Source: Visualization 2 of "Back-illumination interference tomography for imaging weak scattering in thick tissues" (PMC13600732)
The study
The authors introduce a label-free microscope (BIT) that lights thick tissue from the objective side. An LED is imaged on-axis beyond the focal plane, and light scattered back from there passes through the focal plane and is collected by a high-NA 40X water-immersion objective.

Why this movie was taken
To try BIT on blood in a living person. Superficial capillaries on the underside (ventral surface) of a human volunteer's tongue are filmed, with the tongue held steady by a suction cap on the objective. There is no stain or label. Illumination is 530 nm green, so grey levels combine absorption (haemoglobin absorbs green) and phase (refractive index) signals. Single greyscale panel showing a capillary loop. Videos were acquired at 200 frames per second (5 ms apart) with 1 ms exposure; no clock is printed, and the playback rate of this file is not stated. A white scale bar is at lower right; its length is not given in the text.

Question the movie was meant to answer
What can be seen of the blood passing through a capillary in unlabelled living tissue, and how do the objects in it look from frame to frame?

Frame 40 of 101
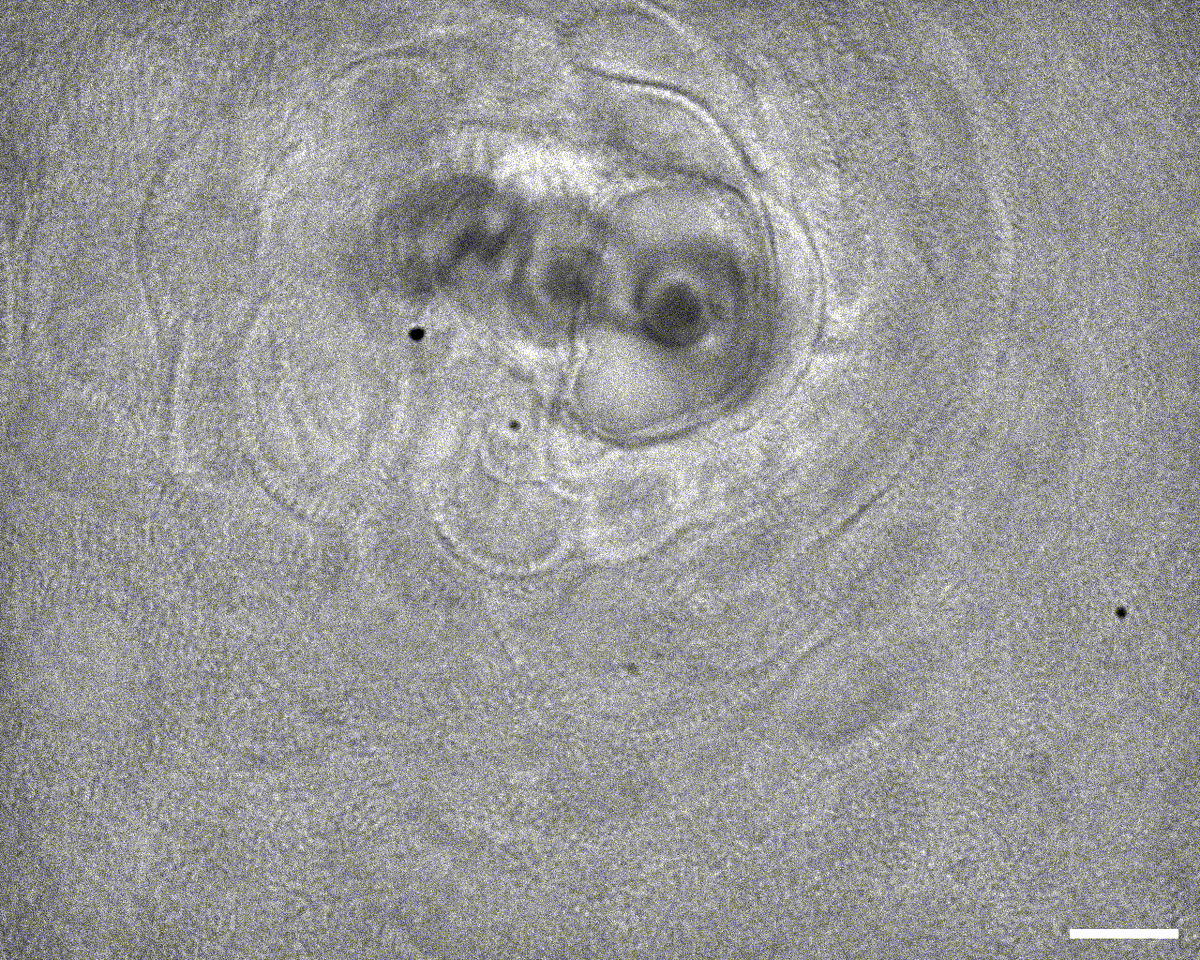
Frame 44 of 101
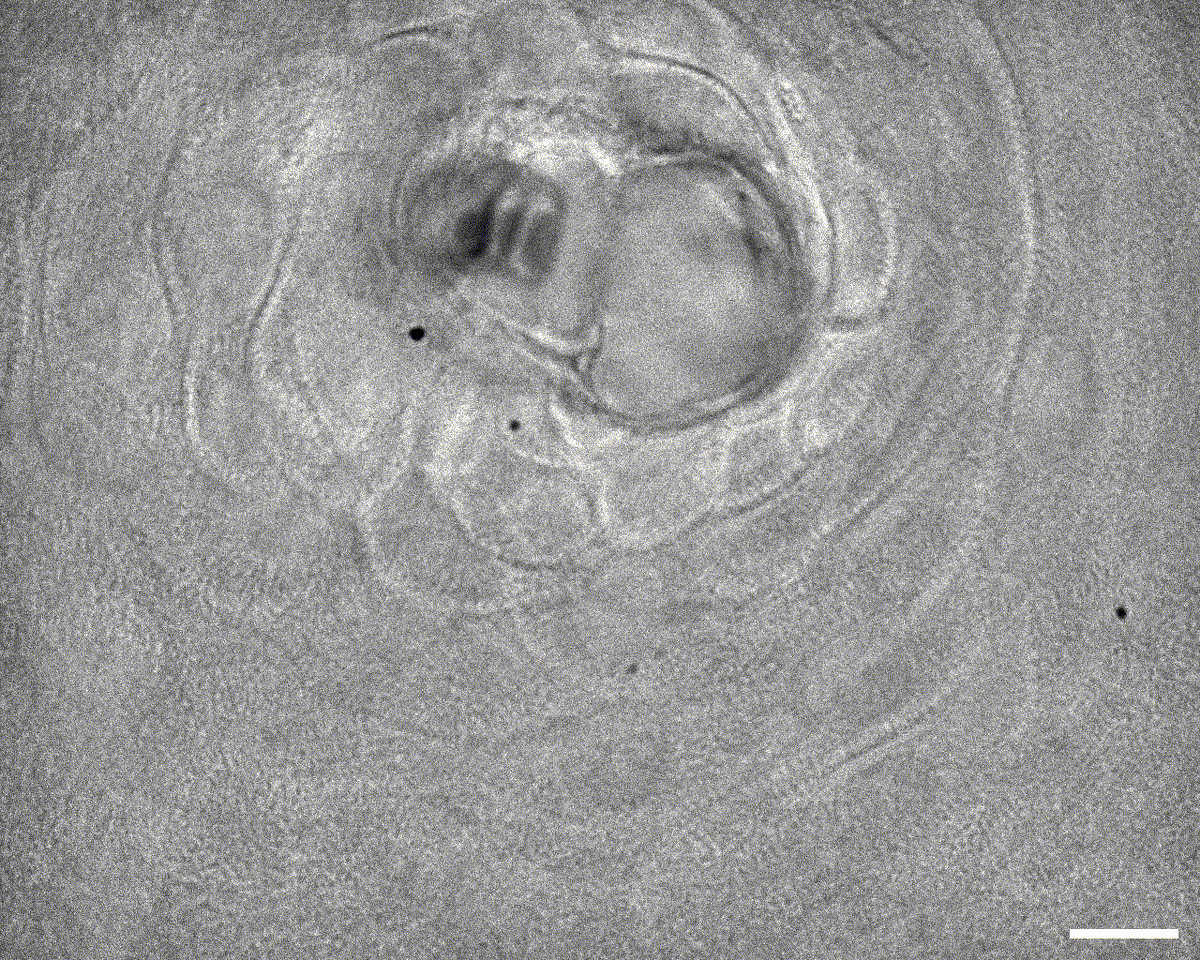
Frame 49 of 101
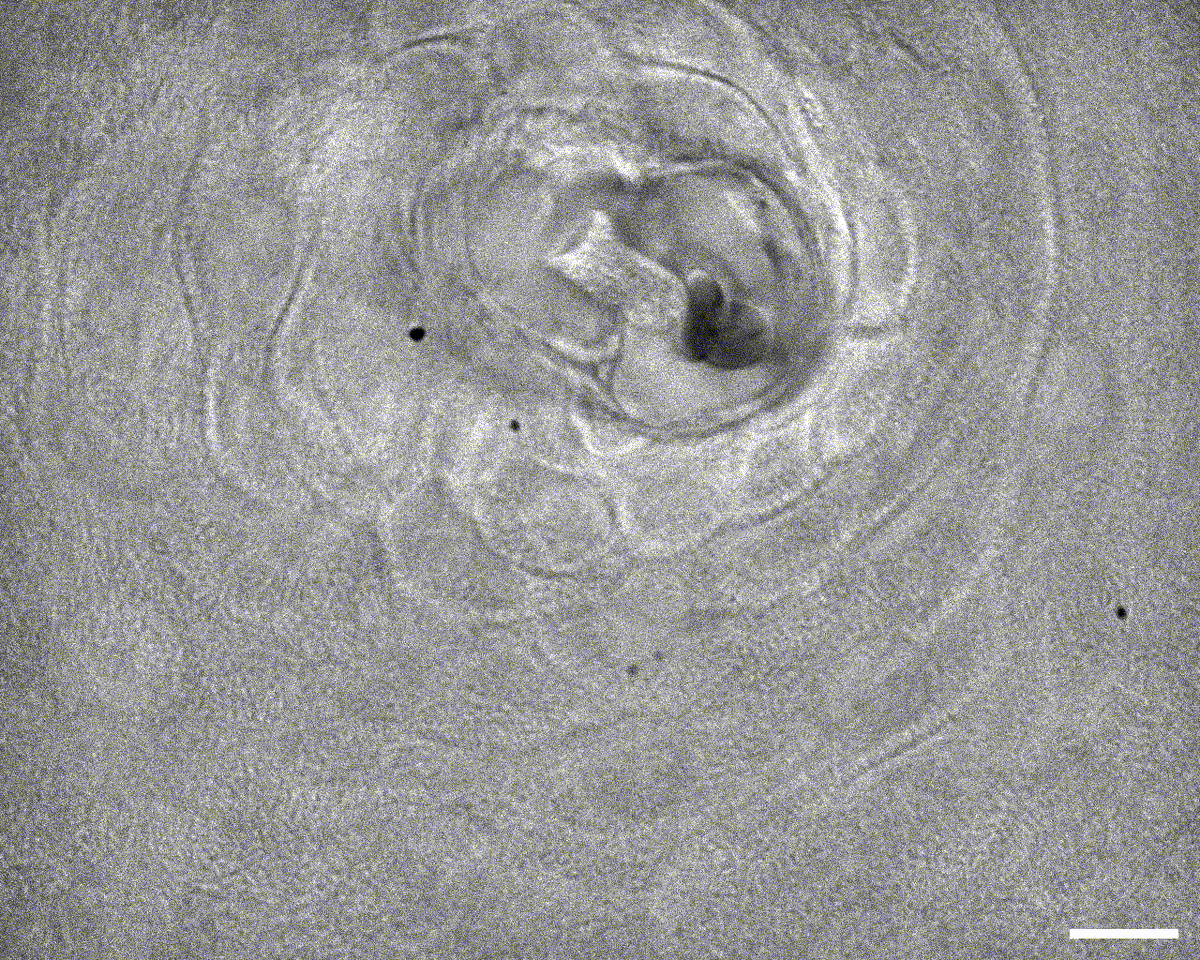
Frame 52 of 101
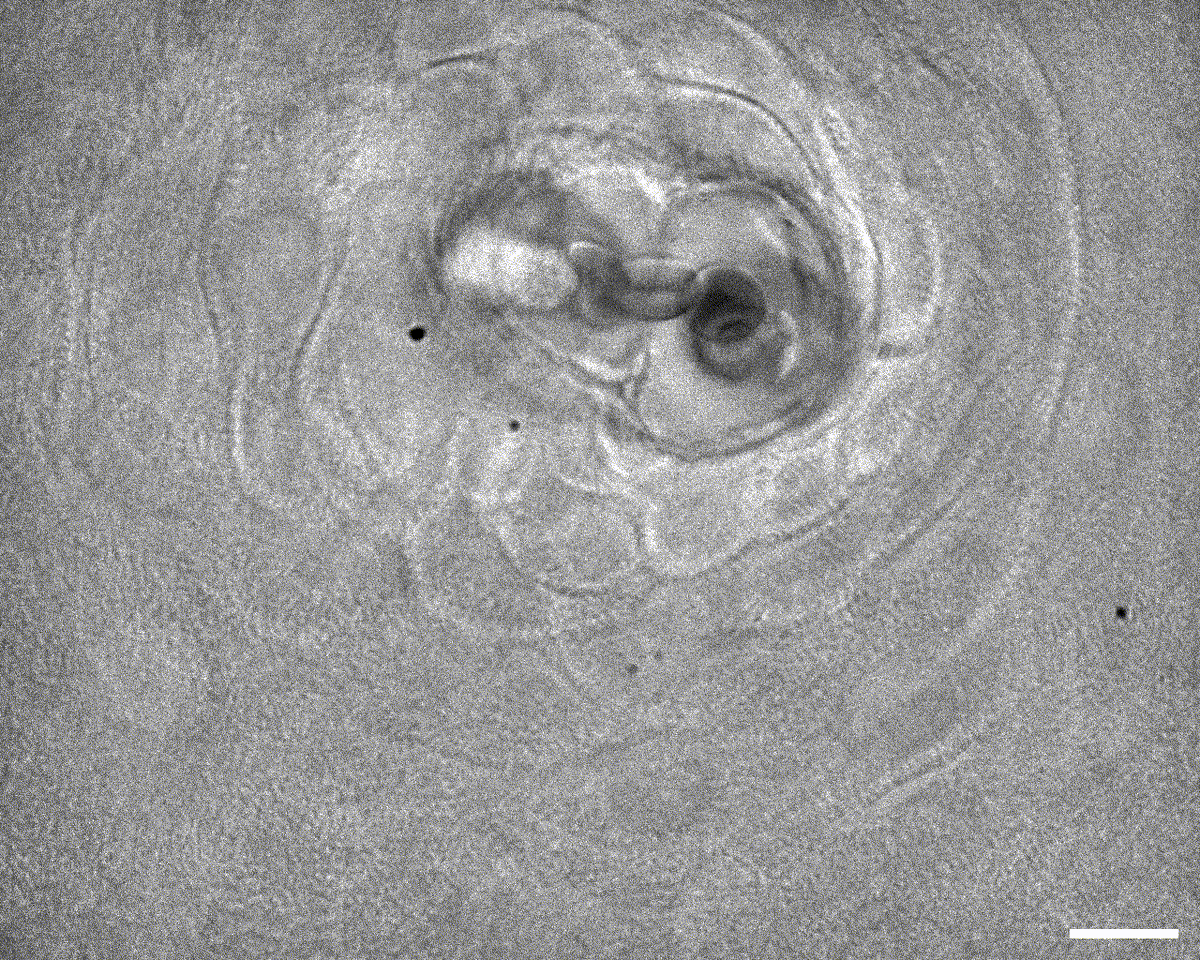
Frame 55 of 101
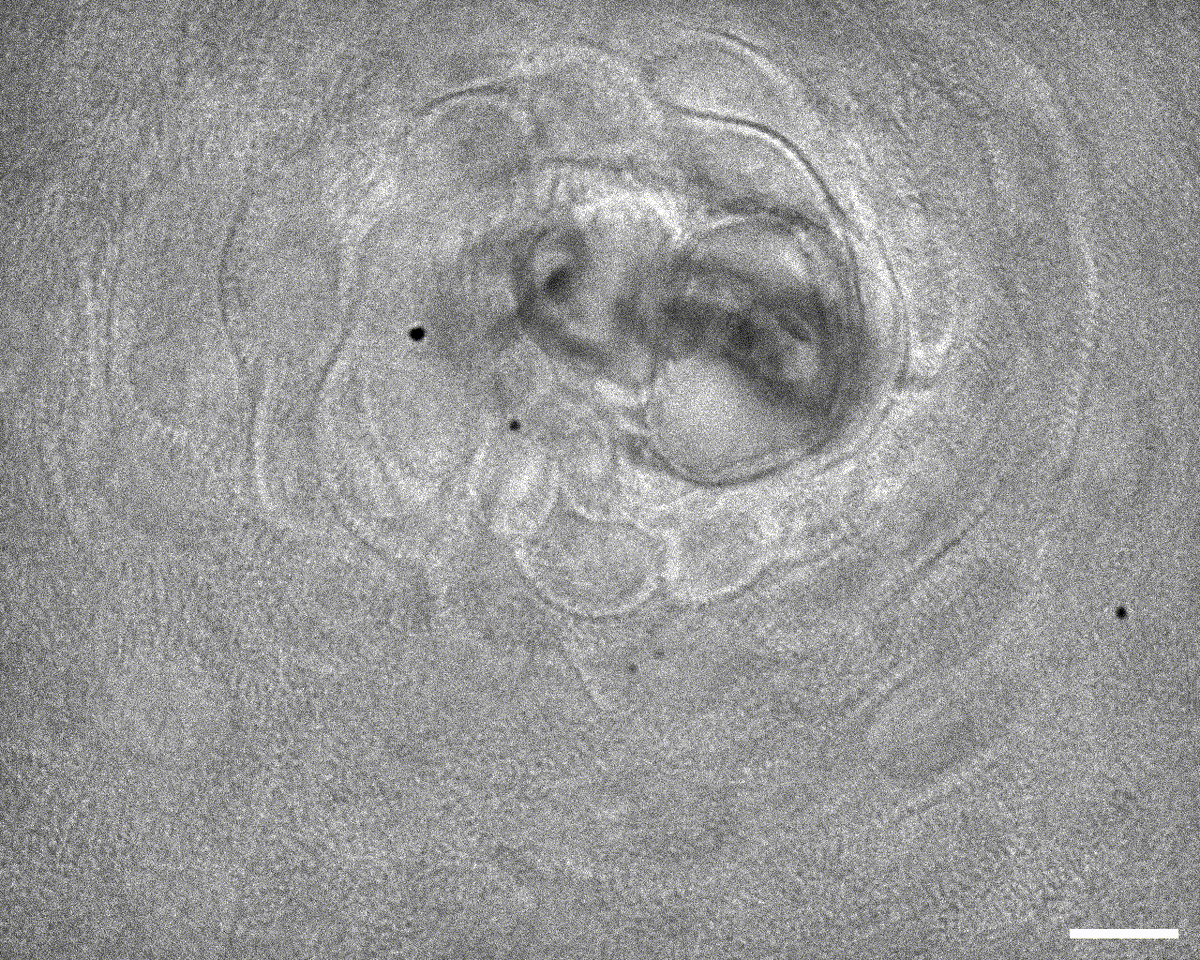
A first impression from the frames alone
Leukocyte turns end over end, nearly halts at one end, and crosses with an angular, notched leading end. Frames: a rounded granular end sharpens first and hardly moves for about 15 ms, while the originally upstream end swings forward and leads. At frame 49 the leading end is angular and slightly notched with fine streaks, and the body narrows toward the red cells behind; by frame 52 it is a smooth rounded capsule. Established: leukocytes are stiffer and more viscous than red cells and are usually pictured as plugs or bullets in capillaries. Inference: the cell may pivot on the inner side of the bend, one end may briefly contact the wall, or the shape may belong to an already polarised cell. Tilt and defocus could create part of the apparent reversal and shape change. A label-free view of a leukocyte reorienting at a human capillary bend could bear on transit delay.

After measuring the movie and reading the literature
White cells swing round in a capillary bend
Both pale, probably white, blood cells filmed in one human tongue capillary loop swing sideways in the same direction at the bend, because one end moves slower than the other; in one of the two, the end that came into focus first ends up trailing.

Two limits come first. A completed change of leading end is seen in 1 of 2 pale cells, and calling it a reversal needs a depth order that the movie does not measure directly.

Blood in this tongue capillary rises from depth in the right limb, crosses leftwards and sinks. After a plasma gap an elongated granular cell appears in frame 45, with a small platelet-like body nearby, matching the white cell in the caption of figure 4c,d.

With the tissue registered, the rounded, sharply focused end A moves about 20, 9 and 23 px per 5 ms while end B moves 34, 39 and 45. The axis turns 84 degrees in 30 ms at nearly constant apparent length. A nearly stalls for about 10 ms and then trails. That much is seen.

The second cell (frames 88-92), measured the same way, turns 71 degrees in 15 ms in the same sense, its first end again the slower one after frame 89, and is nearly broadside when focus is lost. So turning occurs in 2 of 2 cells. A shared sense points to the vessel rather than to adhesion or to one unusual cell, but it would also fit projection of a shared curved path.

Did A truly arrive first? Cell 2 is bright on arrival, near background in focus and bright on leaving, and the supplement shows a deep nucleus with a bright outline and a superficial one with a dark outline. By that rule A, the dark half, is shallower and B deeper, which supports reversal. The main text's bead description, read with the supplement's sign convention, says the opposite. I therefore give a true three-dimensional exchange about even odds.

The notched leading end moves with the cell and is not a wall shadow. The smooth outline in frame 52 comes with loss of focus, so recovery of shape is not shown. An internal brightness step at a fixed place in frames 46-48, lost from that place later, leaves two bodies possible.

Passive turning in the flow is the likeliest cause, but no flow profile was measured; cause, wall contact and polarisation are untested. No pale cell appears in any of the 75 frames of Visualization 1.

The paper reports a white cell passing; the text read does not mention the turn, and figure 4 is unavailable. The nearest opened work outside it models neutrophils in a constriction. What is left as new is a measured swing in two cells from one loop: modest, and ordinary in kind.

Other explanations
1. Projection: the cells simply follow a curved three-dimensional path and tilt. For: strong depth-dependent contrast; cell 2's apparent length varies 69-118 px; a shared sense in 2 of 2 cells would also follow from shared geometry. Against: cell 1's length stays 123-131 px from frame 46 to 51 apart from 136 at weak-edged frame 50. About 17%. Test needed: depth-resolved imaging, cannot be run.
2. Two bodies moving together in cell 1. For: an internal brightness step sits at the same place, 78-79 px from A, in frames 46-48, A looks like a closed oval, faint crease at frame 52. Against: the step is not kept at that place in frames 49-51 (43, 90, 45 px); one continuous capsule; focus or a nucleus could make the step. About 10%.
3. Brief wall adhesion. For: 9 px step at 46-47. Against: never stops, contact not resolved, cell 2 turns without a stall. About 3%.
4. Polarised cell or imprint of a neighbouring red cell as cause of the notch: untested, can coexist. Cell 2 is also angular at frames 91-92.
5. Registration artefact: about 2%; drift is far below the faster end's steps.

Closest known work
PMC13600732 (opened): the same movie; reports that a WBC passes. Left as new: the measured turn, unequal end speeds and lead exchange.
PMC3603890 (passages opened): simulated neutrophil transit through a curved-wall constriction in a straight channel; shares geometry and transit time; no bend or end reversal in the passages read.
PMC6516827 (passages opened): single-cell flow in mouse retina, cites leukocyte velocity in human capillaries; speed, not orientation, in the passages read.
PMC5871877, PMC7763965 (abstracts only): non-invasive white-cell assessment in nailfold capillaries; no orientation.
PMC8917159 (abstract only): red cells simulated in winding capillaries.
That elongated bodies turn in shear is established knowledge, not checked in a paper.

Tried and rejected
My first reading that cell 2 does not turn: wrong, measurement shows a 71 deg swing. Registration drift as cause. Notch as a fixed wall shadow. Template tracking of the A tip and platelet: unreliable. Brightness scan for pale cells did not separate them from bright tissue, so all 75 frames of Visualization 1 were checked by eye. Moment-based axis at frame 49: threshold-dependent. Capsule recovery at frame 52: confounded with defocus. Searches for leukocyte tumbling or turning at bends found no match.

